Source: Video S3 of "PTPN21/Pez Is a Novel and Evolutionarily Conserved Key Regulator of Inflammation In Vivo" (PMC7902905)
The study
The authors wound the epithelium of living Drosophila embryos with a laser, film the macrophages by spinning disc confocal microscopy, and test what the protein tyrosine phosphatase Pez does in these cells.

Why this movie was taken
It compares macrophages after wounding in two stage 15 embryos, control (top) and PezCB, a mutant carrying an insertion in the Pez gene (bottom). All macrophages express cytosolic GFP, shown with the Fire lookup table: dark blue is low signal, then purple, red, orange and yellow to white for high signal. The colours show GFP brightness, not different markers. Dark round areas inside the cell bodies are vacuoles. An asterisk marks the wound centre in the first frame. A dashed oval is also drawn there, probably the wound perimeter, although the caption places that outline in the final frame. Frames are 30 s apart; the printed clock runs from 00:00 to 60:00 (minutes). Scale bar 20 µm.

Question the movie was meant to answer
How do macrophages behave during the hour after a laser wound, and does this differ between control and PezCB embryos?

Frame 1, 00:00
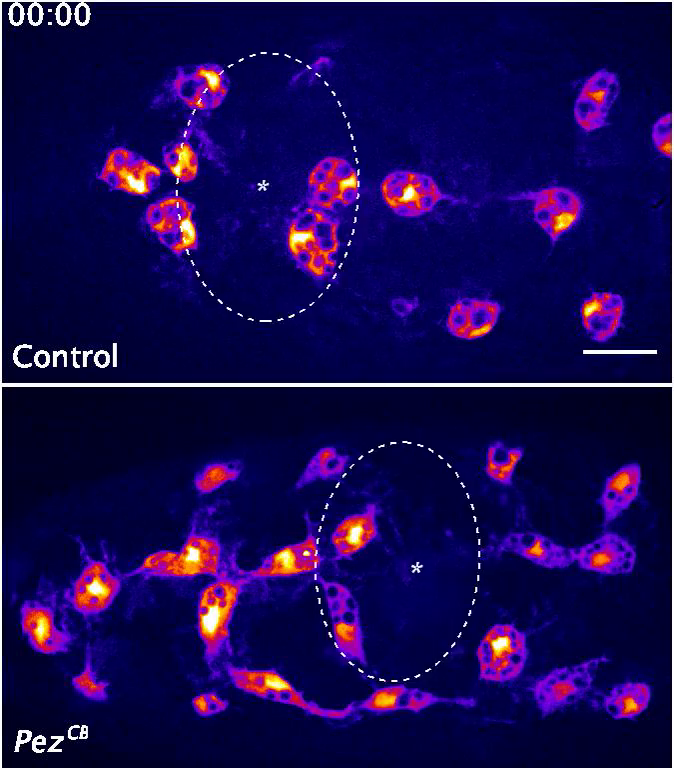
These are Drosophila macrophages (hemocytes), which by stage 15 have spread from the head through the embryo and crawl in the space beneath the epithelium. They move by actin-driven lamellipodia and engulf apoptotic cells. Cytosolic GFP fills each cell but is excluded from the vacuoles, which are probably mostly phagosomes holding earlier corpses.

In other work on fly embryos, laser wounding triggers an epithelial calcium wave that activates DUOX to make hydrogen peroxide. Macrophages need this to respond, partly through Src-family kinase and Draper signalling. Because that signalling depends on tyrosine phosphorylation, losing a tyrosine phosphatase such as Pez could alter recruitment, retention at the wound or clearance of debris. The movie tests the first two most directly.

At time zero neither embryo has a macrophage crowd at its wound centre. The damaged epithelium is unlabelled, so the wound looks empty. Control macrophages are mostly compact and heavily vacuolated, and several already sit at the wound margin. PezCB macrophages are more numerous in view, and many are elongated and joined in chains by thin processes, with two just inside one edge of the wound. These differences could reflect genotype, but also embryo region or starting positions, so later recruitment must be judged against them.

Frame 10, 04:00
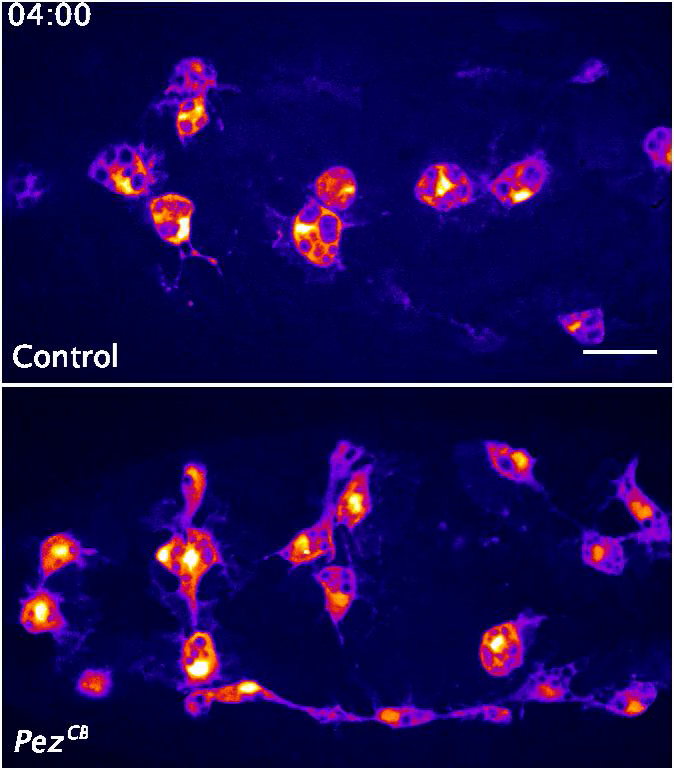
In both embryos the macrophages are extending protrusions and rearranging contacts, but no crowd has formed at the wound centre. The early response is mostly local actin remodelling, with little net migration toward the damage.

In control, the lower macrophage of the pair at one wound edge spreads lamellipodia, and a cell at the opposite edge grows branched processes. A small margin cell moves along the edge to join its neighbour. A more distant macrophage advances about 10 µm woundward, while the cell ahead of it shifts away from the wound to meet it.

In PezCB, the chain beside the wound breaks: one cell elongates, loses contact with its neighbour and moves away from the wound, while others separate and realign. This resembles contact repulsion, known in dispersing embryonic macrophages, though its cause is untested here. The two cells at the wound edge move mainly along it. Cells that fade in either embryo have probably left the focal plane. A recruitment difference is not yet evident.

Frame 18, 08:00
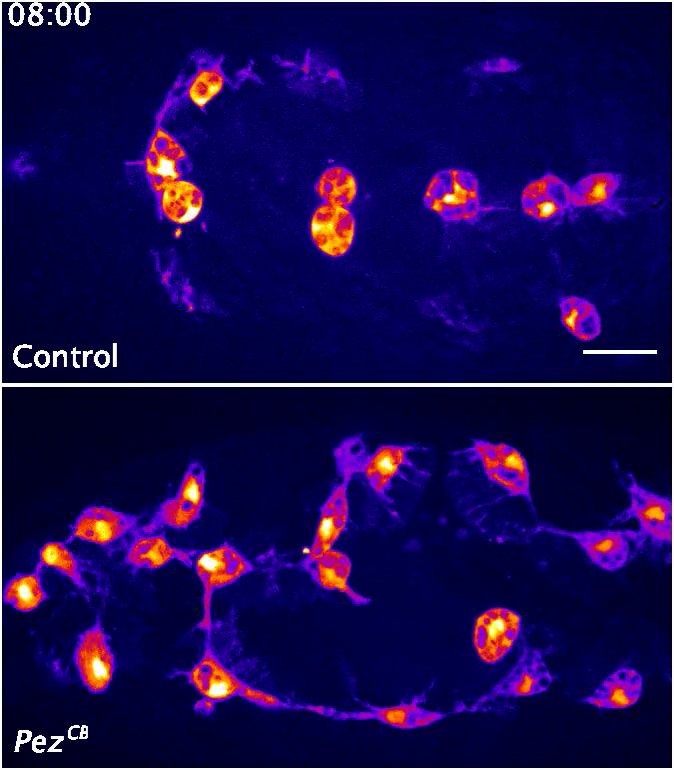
Directed recruitment is now plausible in the control. The macrophage lying behind the margin crawls about 10 µm woundward, and three cells line that side of the wound, linked by thin processes. The neighbour that had branched processes withdraws them and rounds up, leaving a small GFP fragment. On the opposite edge, the lower cell of the pair also loses its lamellipodia, so early spreading was not a commitment to enter. A distant macrophage covers roughly 20 µm in four minutes, but pauses against a cell that moved away from the wound to meet it, so contact may be competing with wound cues.

PezCB macrophages are clearly motile. Two tightly apposed cells separate, one moving outward and the other inward on a long tethering process. Others spread broad, ribbed lamellae, probably supported by actin bundles. Basic protrusion and crawling therefore persist, but the movement is mostly mutual rearrangement. Neither wound centre is crowded, so a recruitment defect cannot yet be inferred.

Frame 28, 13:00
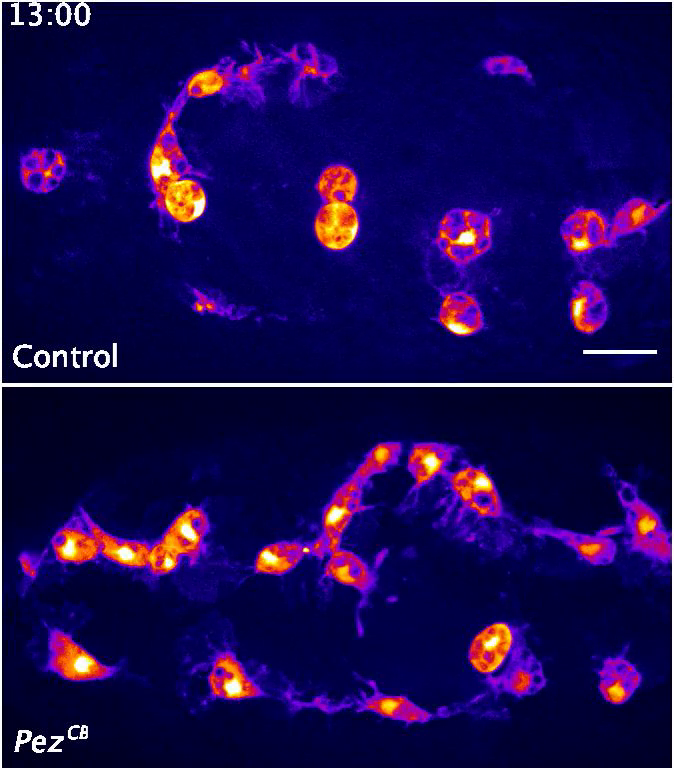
Contact between macrophages still shapes most of the visible movement in both embryos, but the control margin is beginning to fill. The three linked control macrophages hold their arc, and beyond its end dim, branched cells brighten and fan lamellae toward the wound; another lies along the opposite margin. They are either arriving from deeper tissue or rising into focus, which this view cannot separate. No control cell body crawls woundward, and the neighbouring pair stays rounded and nearly still. The distant macrophage that had stopped against another cell elongates, detaches and moves outward. Its former neighbour then follows and rejoins it, closer to contact-and-release than to chemotaxis.

In PezCB, one macrophage moves about 15 µm toward the cells it has touched with a thin process, while its trailing tether thins and then retracts, as expected if traction at the front is coupled to rear release. Two macrophages meet through their broad lamellae, which shrink as the cells join an arc at the margin. Another sends branched protrusions into the cell-poor area but its body barely follows. PezCB cells therefore polarise and migrate, and both wound centres stay empty.

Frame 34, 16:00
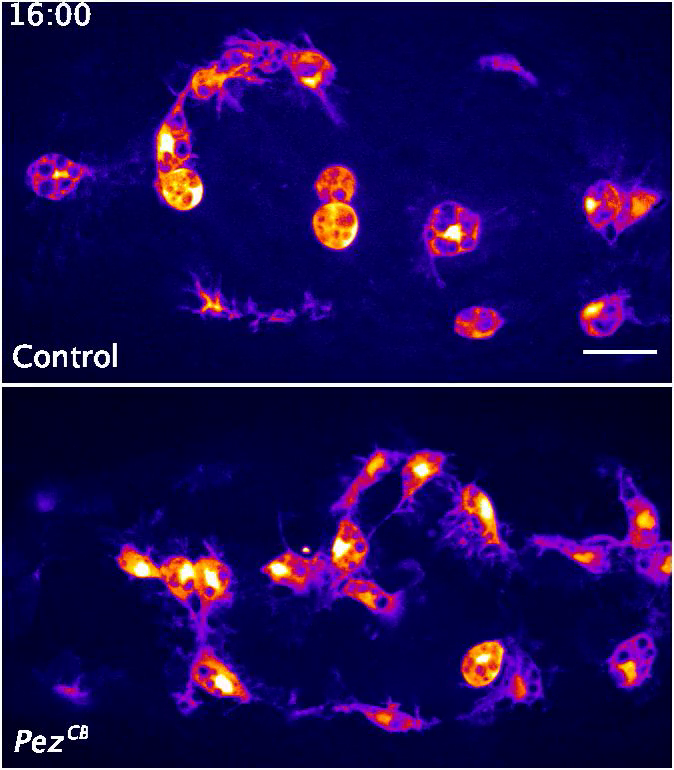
Macrophages now line more of the control margin, while making and breaking contacts dominates in PezCB. The control arc extends as its dim, branched outer members become distinct vacuolated bodies, either arriving or rising into focus. Its end cell becomes more compact and extends a process inward. The cell behind the margin creeps about 3 µm toward the arc, the rounded pair barely moves, and two vacuolated macrophages farther out separate, one moving slightly woundward and the other away.

The outermost cell of the PezCB chain detaches at about 14:00, moves outward and fades, probably leaving the focal plane. The other three pack together while the inner cell swings about 15 µm. Its diffuse lamella meets protrusions from a separate macrophage, and they condense into a narrow bridge that lasts to 16:00. In wild-type embryonic macrophages, colliding lamellae couple their cytoskeletons through a transient adhesion before repelling (PMC4398973); this bridge may be such a coupling, so PezCB cells appear able to form one, though separation has not followed yet. Nearby, one macrophage replaces its branched protrusions with a broader lamella and edges into the cell-poor area. Neither wound centre is crowded.

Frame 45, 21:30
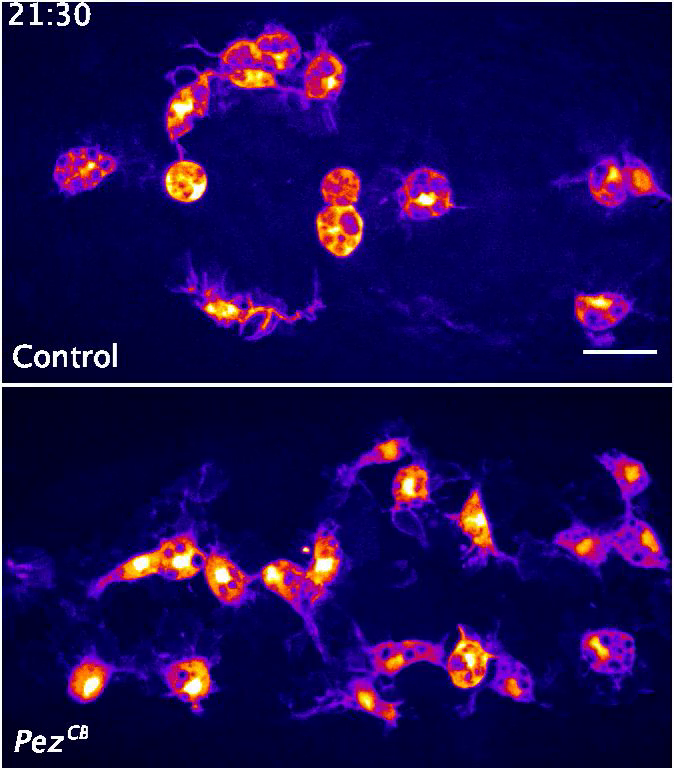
Woundward migration now resumes weakly in the control, and engulfment-like pockets appear in both embryos. Two isolated, vacuolated control macrophages on opposite sides of the wound both crawl toward it, by about 8 µm and 12 µm. Shared direction from opposite sides fits a wound attractant better than contact alone. Margin cells tighten their arc instead of entering: one pulls off the rounded macrophage, leaving a thin tether, and by 20:00 carries a thin-rimmed hollow loop. The end cell's inward process briefly reaches the rounded pair, then retracts. Along the opposite margin a branched macrophage grows brighter, probably spreading or rising into focus.

In PezCB, the narrow bridge frays and breaks by about 17:30, and the freed macrophage compacts and shifts outward, so separation after coupling still occurs without normal Pez. Another cell breaks away, travels roughly 18 µm and joins a rounded macrophage that has extended a process toward it. One arc cell leaves its neighbours, moves several micrometres into the wound area and from 20:30 extends a hollow, thin-rimmed pocket about 8 µm across, probably a phagocytic cup or macropinocytic ruffle. Neither wound centre is crowded, and a genotype difference in recruitment is not yet evident.

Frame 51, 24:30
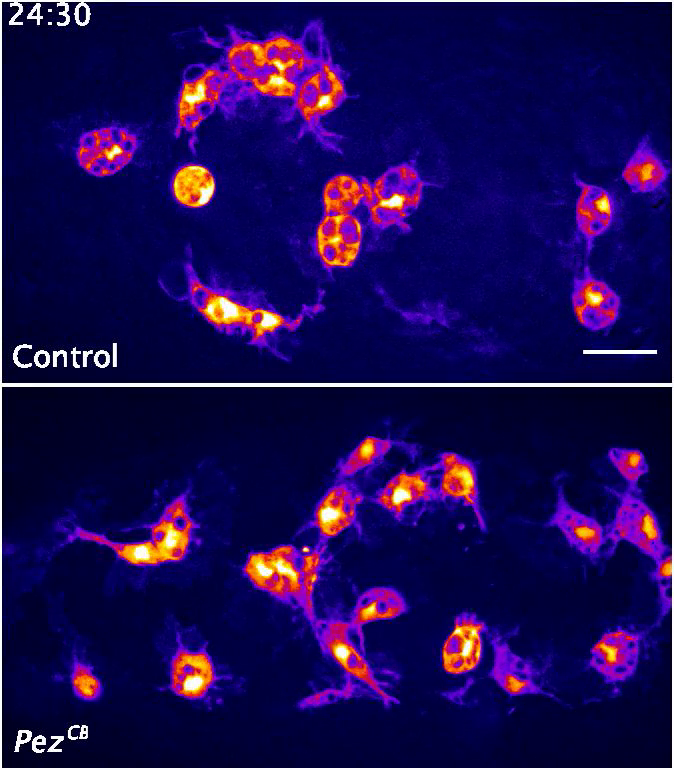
Woundward migration in the control persists, strengthening the case for an attractant. The two isolated, vacuolated macrophages on opposite sides advance another 7-8 µm, roughly 2.5 µm/min, and one reaches the rounded pair at about 23:30. The arc cells send short processes inward, but their bodies stay packed, so contact or adhesion may be holding them at the margin. The thin tether to the rounded macrophage retracts. On the opposite margin, the branched macrophage draws in many processes, a new hollow loop forms at its end, and two bright bodies appear, so it is probably two cells. Farther out, a pair separates and one partner reaches a new neighbour.

PezCB macrophages keep exchanging partners: one leaves its chain to join a cluster just as a cluster member moves off about 13 µm. The hollow pocket on the arc cell is drawn back against the cell body by 23:00, as expected if it is closing around cargo or fluid, though completed uptake is not clear. The link formed with the rounded macrophage breaks by 23:00; the freed cell then spreads a curved lamella and travels about 15 µm. Several cells now line the cell-poor area without crossing it. PezCB cells remain fast and polarised, and neither wound centre is crowded.

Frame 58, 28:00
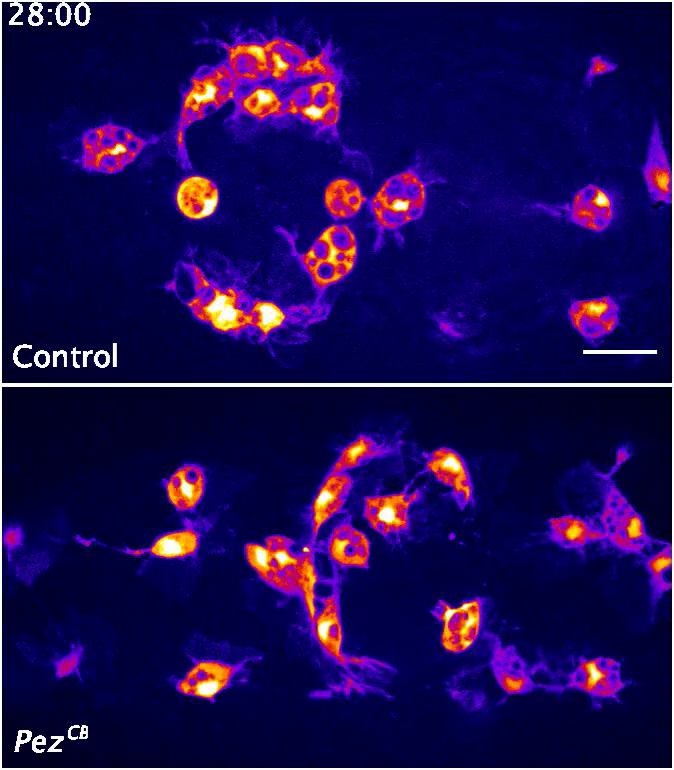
Control macrophages are remodelling around the wound more than migrating into it. From 25:00 one cell already packed in the arc slides about 5 µm toward the wound and, with its neighbour, forms a second row, while another body becomes distinct behind it. The margin group is therefore loosening inward and perhaps gaining cells, rather than merely being trapped. The arc's end cell lengthens its inward process. Across the wound, a margin cell's process reaches the pair's lower macrophage, which later separates from its partner, moves about 5 µm toward that contact and sends branched protrusions inward. The two previously woundward-moving cells almost stop, so the attractant response is intermittent or overridden by contact.

One PezCB macrophage withdraws its curved lamella and travels roughly 18 µm back toward its neighbours, near 5 µm/min, so motility is intact. Another pair separates, one partner thinning its long tail as its body advances. A heavily vacuolated cell protrudes, then moves about 6 µm into the cell-poor area. Loss of wound-directed persistence is possible, but ongoing partner exchange could also explain these paths.

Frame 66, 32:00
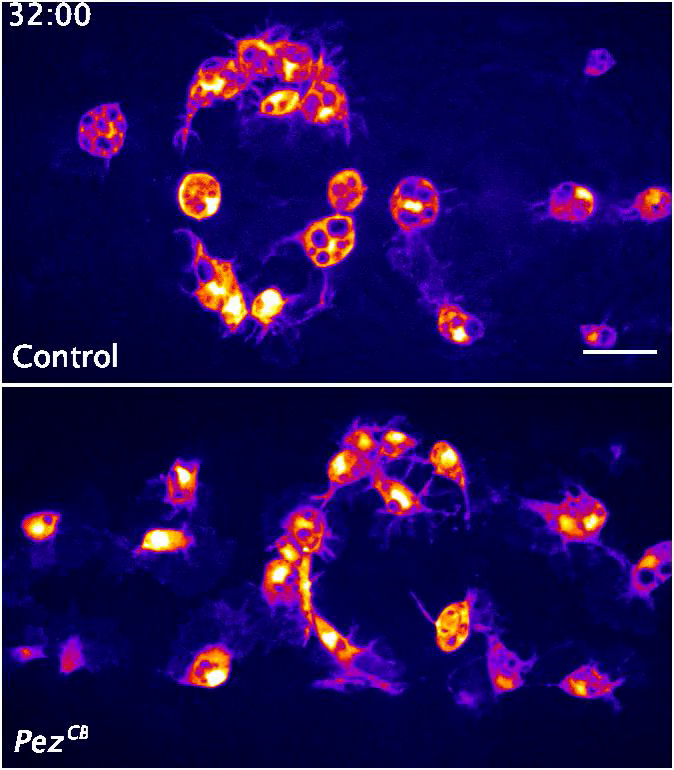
Control macrophages are holding the wound margin rather than entering it, and attraction still looks intermittent. The two isolated cells that had been heading woundward back away by about 5 µm. One withdraws its process and rounds up, while the other joins its diffuse protrusions to those of a newly distinct cell. The recently separated pair regains contact as its lower member moves back about 4 µm. On the opposite margin the bright cells resolve into separate bodies and extend a process along the wound edge. Only a distant macrophage approaches, by about 6 µm.

PezCB macrophages rearrange faster. Between about 28:30 and 29:30 one pulls back from the cell-poor side and packs into the chain, while a neighbour moves about 10 µm along it, leaving two clusters joined by thin processes. Two others draw tightly together by 31:30. The heavily vacuolated cell narrows its blunt protrusion into a thin inward process, but its body stays put, so protrusion is not producing advance. Both genotypes now line an empty centre, so no clear recruitment difference is visible.

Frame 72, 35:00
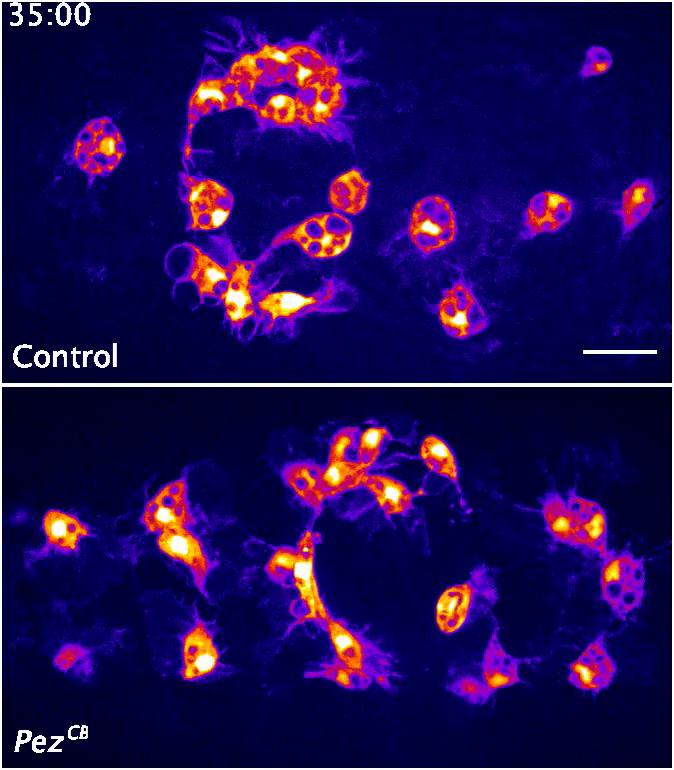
Engulfment-like membrane extension now spreads among the control margin macrophages, alongside contact remodelling. From about 33:30, a cell extends a thin-rimmed hollow structure roughly 8 µm across, larger and rounder than most earlier loops, and by 35:00 its neighbours carry several more. These are probably phagocytic cups around unlabelled debris, though macropinocytic ruffles could look similar. A smaller hollow loop on the PezCB chain, like the pocket seen earlier, suggests that this membrane extension persists without normal Pez.

Control cells also link around the wound: the arc's end cell reaches the rounded macrophage by 34:30, as that cell shifts about 3 µm inward, while a process from the pair meets the opposite margin group. One formerly woundward-moving cell backs off another 7 µm, although a distant macrophage approaches by a similar amount.

One PezCB macrophage leaves its cluster by 33:00 and travels about 13 µm to join the next, leaving a thin bridge; elsewhere separate macrophages pair up. The vacuolated cell retracts its inward process. Margin cells here exchange partners faster than in control, possibly reflecting weaker retention, while both centres stay empty.

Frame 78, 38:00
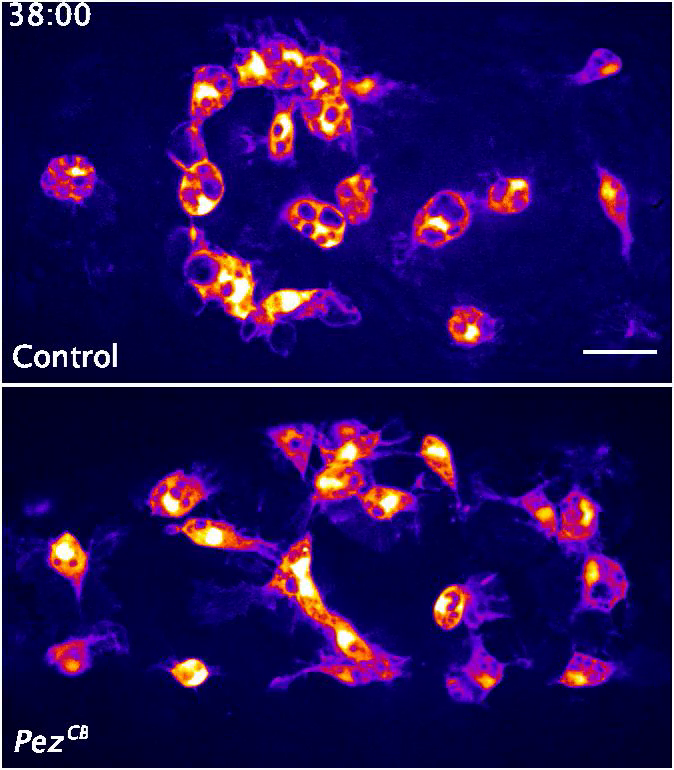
Macrophages in both embryos now draw hollow structures inward, and a control cell makes the first clear departure from the margin into the wound. The thin-rimmed structure on the control margin cell is drawn into the cell, and by 38:00 it is a vacuole of about 8 µm surrounded by GFP-filled cytoplasm. The smaller loop on the PezCB chain likewise becomes a vacuole of about 5 µm by 36:30, so uptake does not depend on normal Pez here. The unlabelled cargo leaves phagocytosis and macropinocytosis unseparated. One control arc cell pulls away from about 35:30 and moves some 7 µm inward, so contact does not hold every margin cell. The pair's lower cell withdraws its process and rounds up. A distant macrophage advances about 11 µm woundward and meets another through lamellae, while one on the opposite side moves a similar distance outward.

In PezCB, an elongated macrophage turns woundward, reaches the chain by 36:30 and then separates from its partner, so these cells can approach. It stops at the chain, whose cells spread a broad lamella away from the wound, and another cell leaves the neighbouring cluster outward. This fits weaker retention, but one inward-moving control cell is thin evidence for a genotype difference.

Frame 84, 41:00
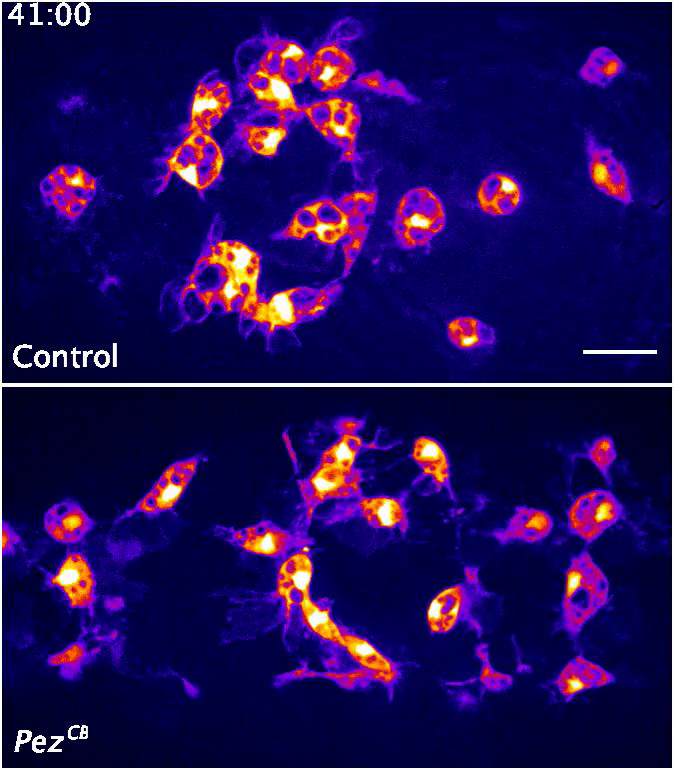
Control macrophages are still exchanging contacts around the wound rather than committing to its centre. The thin link between the vacuolated margin cell and the lower group breaks, and that cell moves about 8 µm along the margin to meet its neighbour. On the other side, the rounded pair's partner elongates toward the opposite margin group while an arc cell sends a process toward it. The arc cell that had departed inward rounds up and shifts sideways against its neighbours, so that entry was not sustained. One more distant macrophage advances about 6 µm woundward. New hollow loops on margin cells suggest that engulfment or macropinocytic activity continues.

In PezCB, the elongated macrophage pulls its body about 14 µm to the chain, mostly between 39:00 and 40:00, and its long form shortens. Woundward approach therefore persists without normal Pez. The chain keeps its broad lamella pointing outward, and the vacuolated cell protrudes away from the wound without advancing, consistent with weaker retention but not proof. Two PezCB cells dwindle to thin processes, probably as their bodies leave the focal plane.

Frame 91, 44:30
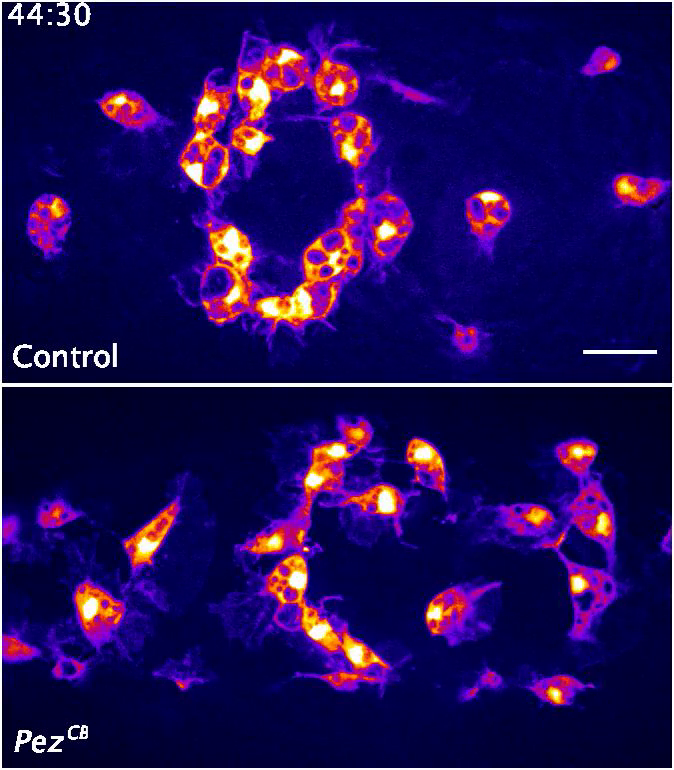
Control macrophages now organise into an almost continuous ring, supporting recruitment to, and retention at, the wound margin rather than invasion of its centre. The vacuolated neighbour outside one margin steadily advances about 8 µm and joins the ring. On the opposite side, another macrophage becomes distinct and approaches by roughly 15 µm. Meanwhile the pair's inward-pointing cell falls back about 9 µm to the margin group, and the arc cell that had briefly entered moves outward too. Thin processes narrow the remaining gap, so adhesion or a cue concentrated at the edge probably holds them there. Two distant cells still move away, so attraction is not universal.

PezCB macrophages remain active, but their margin stays an open arc. One outside cell travels about 10 µm, mostly alongside the wound, and ends only about 6 µm closer, pushing out a vacuole-filled lobe woundward; an elongated cell spreads a broad woundward lamella while its body also shifts mainly alongside. The vacuolated cell still protrudes outward, and cells beyond it link together instead of closing the gap. These cells move well but gain little ground, which points to weaker directionality or retention rather than weaker motility.

